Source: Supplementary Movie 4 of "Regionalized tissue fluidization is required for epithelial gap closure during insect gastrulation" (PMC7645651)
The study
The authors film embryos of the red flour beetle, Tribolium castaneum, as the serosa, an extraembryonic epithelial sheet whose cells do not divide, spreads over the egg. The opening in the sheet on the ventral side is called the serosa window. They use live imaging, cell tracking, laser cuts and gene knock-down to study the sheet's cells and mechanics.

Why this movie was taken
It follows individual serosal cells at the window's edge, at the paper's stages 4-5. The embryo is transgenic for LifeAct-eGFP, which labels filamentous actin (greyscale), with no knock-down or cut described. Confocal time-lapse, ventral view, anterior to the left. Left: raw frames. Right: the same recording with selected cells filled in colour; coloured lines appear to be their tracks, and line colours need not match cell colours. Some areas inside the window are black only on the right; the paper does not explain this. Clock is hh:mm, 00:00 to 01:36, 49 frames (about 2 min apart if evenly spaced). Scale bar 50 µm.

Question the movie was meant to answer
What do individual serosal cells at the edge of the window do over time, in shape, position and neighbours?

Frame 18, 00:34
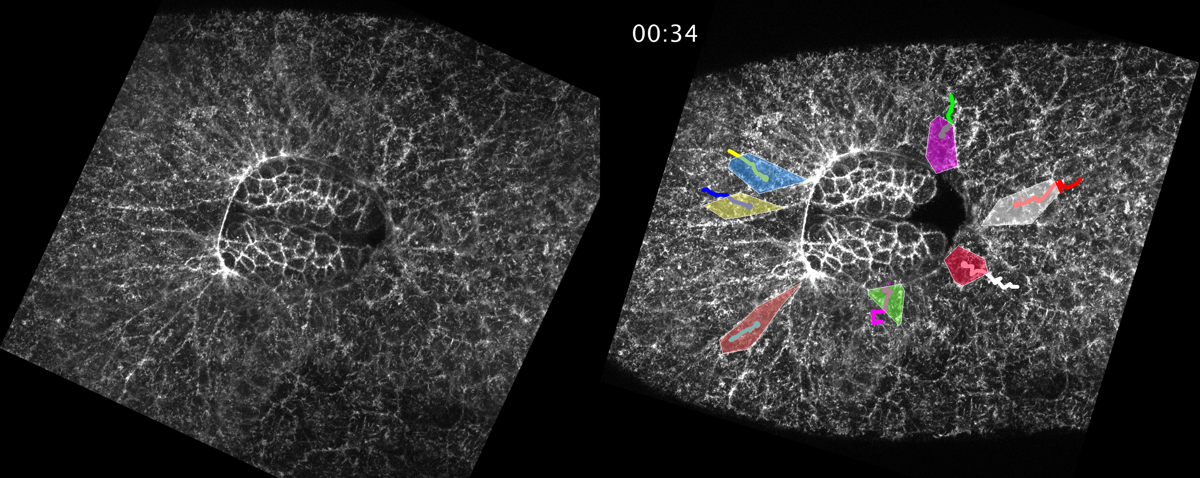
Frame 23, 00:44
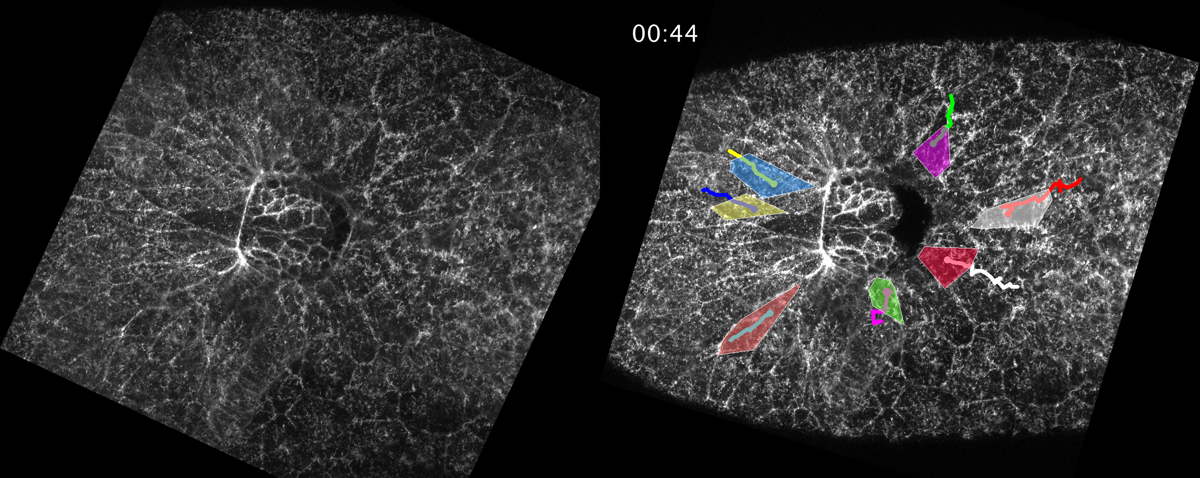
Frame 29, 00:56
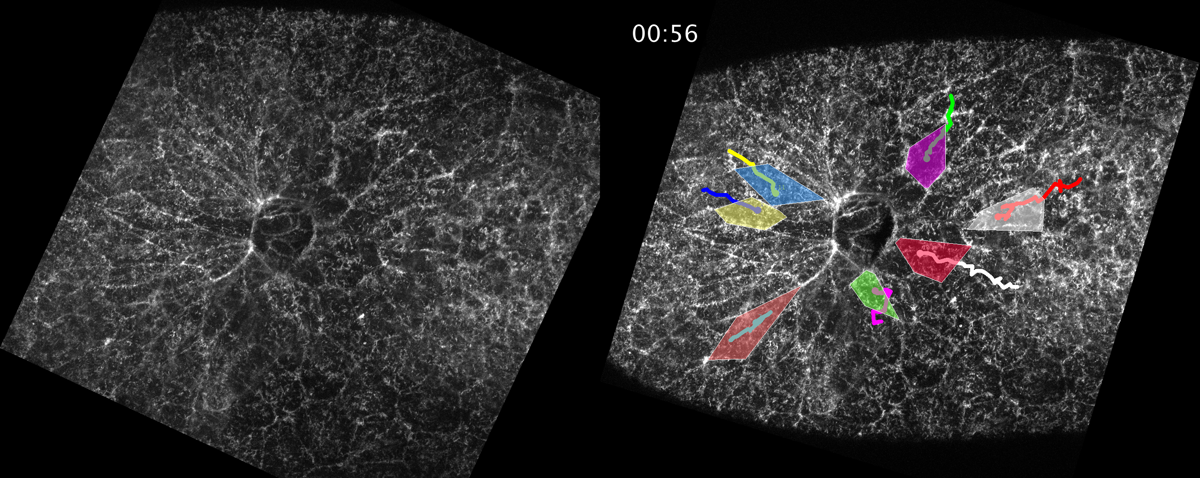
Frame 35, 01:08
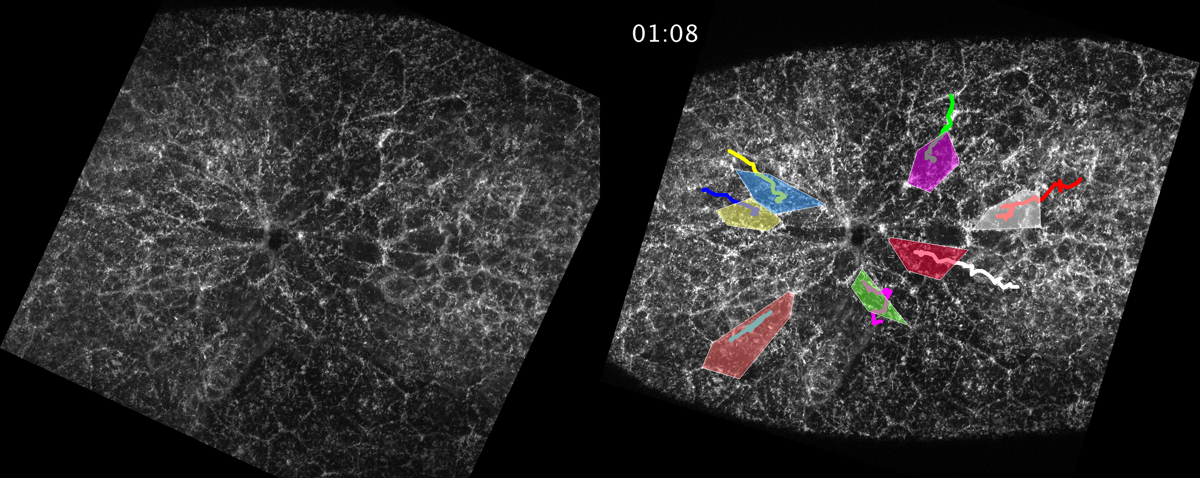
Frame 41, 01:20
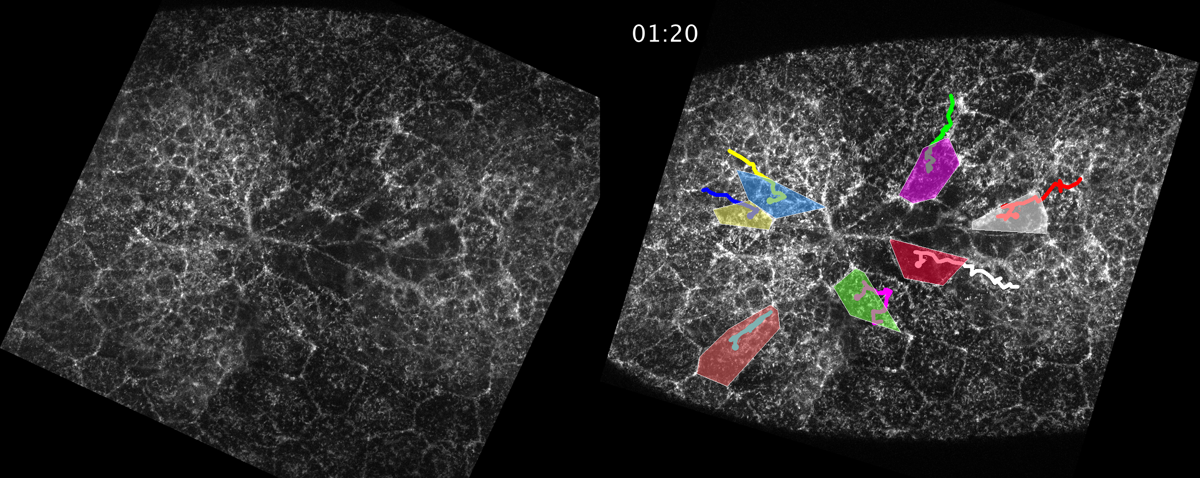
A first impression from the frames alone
Left-behind corner cell stays linked to the rim by one lengthening actin line, a likely trace of the neighbour exchange. Seen: as the rim corner moves on, a bright, continuous LifeAct line runs from the corner focus back to the stranded tip of the marked cell, clearest at about 00:46-00:56. It spans roughly 10-20 µm. Established: when a cell leaves an epithelial edge, its two former neighbours meet ahead of it and make a new radial junction. Inference: this line is probably that junction, so the exit can be partly read here although the notes call the exchanges unresolved. The line looks as bright as the radial cables, so the new contact may be loaded from the start.

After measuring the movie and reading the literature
Actin line trails from window corner toward cell
In one embryo, as the closing hole in a beetle's outer sheet left one cell behind, a lengthening line of actin stretched from the hole's corner back toward that cell; it is probably a border between cells that met in front of it, though their identity could not be traced.

First, the limits. This is one line beside one of seven marked cells in one embryo. The two tests that would settle it, tracking the neighbours with a membrane marker and cutting the line, cannot be run on this movie. Two other marked cells gave no clean repeat (0 of 2), and four were not measured.

In beetle gastrulation the serosa closes over the egg while edge cells leave the rim one by one. The first reader saw a bright actin line joining a rim corner to a cell it had left behind, and proposed that it was the new border between that cell's former neighbours.

The line is real. After finding that the annotated panel is the raw panel turned by 8 degrees, I measured it in raw pixels. The stranded tip hardly moves while the corner travels on, so the path between them grows from 15.8 µm at frame 22 to 31.6 µm at frame 33. It beats random best paths in 14 of 14 frames from frame 22, but against other radial paths from the same corner it is ordinary, sometimes slightly below the median.

Several details go against the first account. The line is longer than stated. In frames 22-28 its bright part stops 4-6 µm short of the drawn tip, and parts of the path are no brighter than their flanks. It reaches the tip only at about frames 29-32. From about frame 33 a small cell abuts it and a branch appears. In frames 16-19, when the tip was already 10-12 µm away, no line rises above chance.

The best reading remains a border made by eviction: a bright-outlined cell lies on one side, another later on the other, and it ends at the marked cell's flank. I give about 70% to an interface between two other cells and about 40% to this cell's own single new contact. A thin process of the marked cell, a seam from several evictions, or left-over rim cable remain open. That the contact is loaded is untested. In the myosin movie a possible counterpart looks dim, and in fly germband new interfaces are myosin-depleted yet tense, pulled from elsewhere.

The source paper already draws this event in Fig. 4j as a T1 transition. It enlarges other cells of this recording. I read the legend of Supplementary Fig. 2, not its images, so I cannot say that no such line is shown. Exchange behind a closing wound edge is also known. What is left is one measured example consistent with a published model, with a weak hint, not steady over time, that actin is added as the border lengthens.

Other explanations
1. Border of a neighbouring unmarked evicted cell, or a seam collecting several evictions (about 30%; still an exchange product). For: it is the lower border of the loop-shaped cell in frames 20-25, stops short of the tip, later branches. Against: it points at and finally meets the tip.
2. Thin extension of the marked cell still reaching the rim (about 14%). For: long drawn taper; LifeAct cannot separate a cell's two close flanks from one interface. Against: no distinct line between tip and focus in frames 16-19; the gap lies next to the cell, not the rim.
3. Remnant of rim cable left in the sheet as sole cause (about 12%). For: the brightest segment was next to the focus at frame 20 and stayed behind; summed excess falls again by frame 33. Against: summed excess rises over frames 22-29.
4. Fibre across one cell, projection of an underlying edge, or noise/glare (about 4% for frames 25-32). Against: present in raw and annotated panels, above random paths, and later part of cell outlines.

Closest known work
Nearest: PMC7645651 (opened; source), same embryo and event; Fig. 4j predicts the new interface. What is left: one measured, lengthening line consistent with that model. PMC4775222 (opened in passages; Drosophila germband): new interfaces after exchange lengthen, bear more tension on laser cutting and are myosin-depleted, the pull attributed to elsewhere. Same: lengthening new interface; differs: no free edge, tension actually tested. PMC3994776 (opened in passages; Drosophila embryo wound): cells behind a cable-lined edge shrink junctions, intercalate and form rosettes; new junctions lie parallel to the wound edge. PMC6037471 and PMC11500814: search openings only. Tribolium searches gave only the source paper as a direct match.

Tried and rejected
Translation-only panel registration failed (r about 0.25); rotation was needed. Automated tip-to-rim paths for blue and yellow cells jumped between targets and count as neither repeats nor absences. Focus picks before frame 9 landed on other rim points, so the moment of leaving is not given. Brightness as tension rejected. Polygon area growth in frames 30-33 not used because vertices were redrawn. Movie 9 is not a clean negative control.

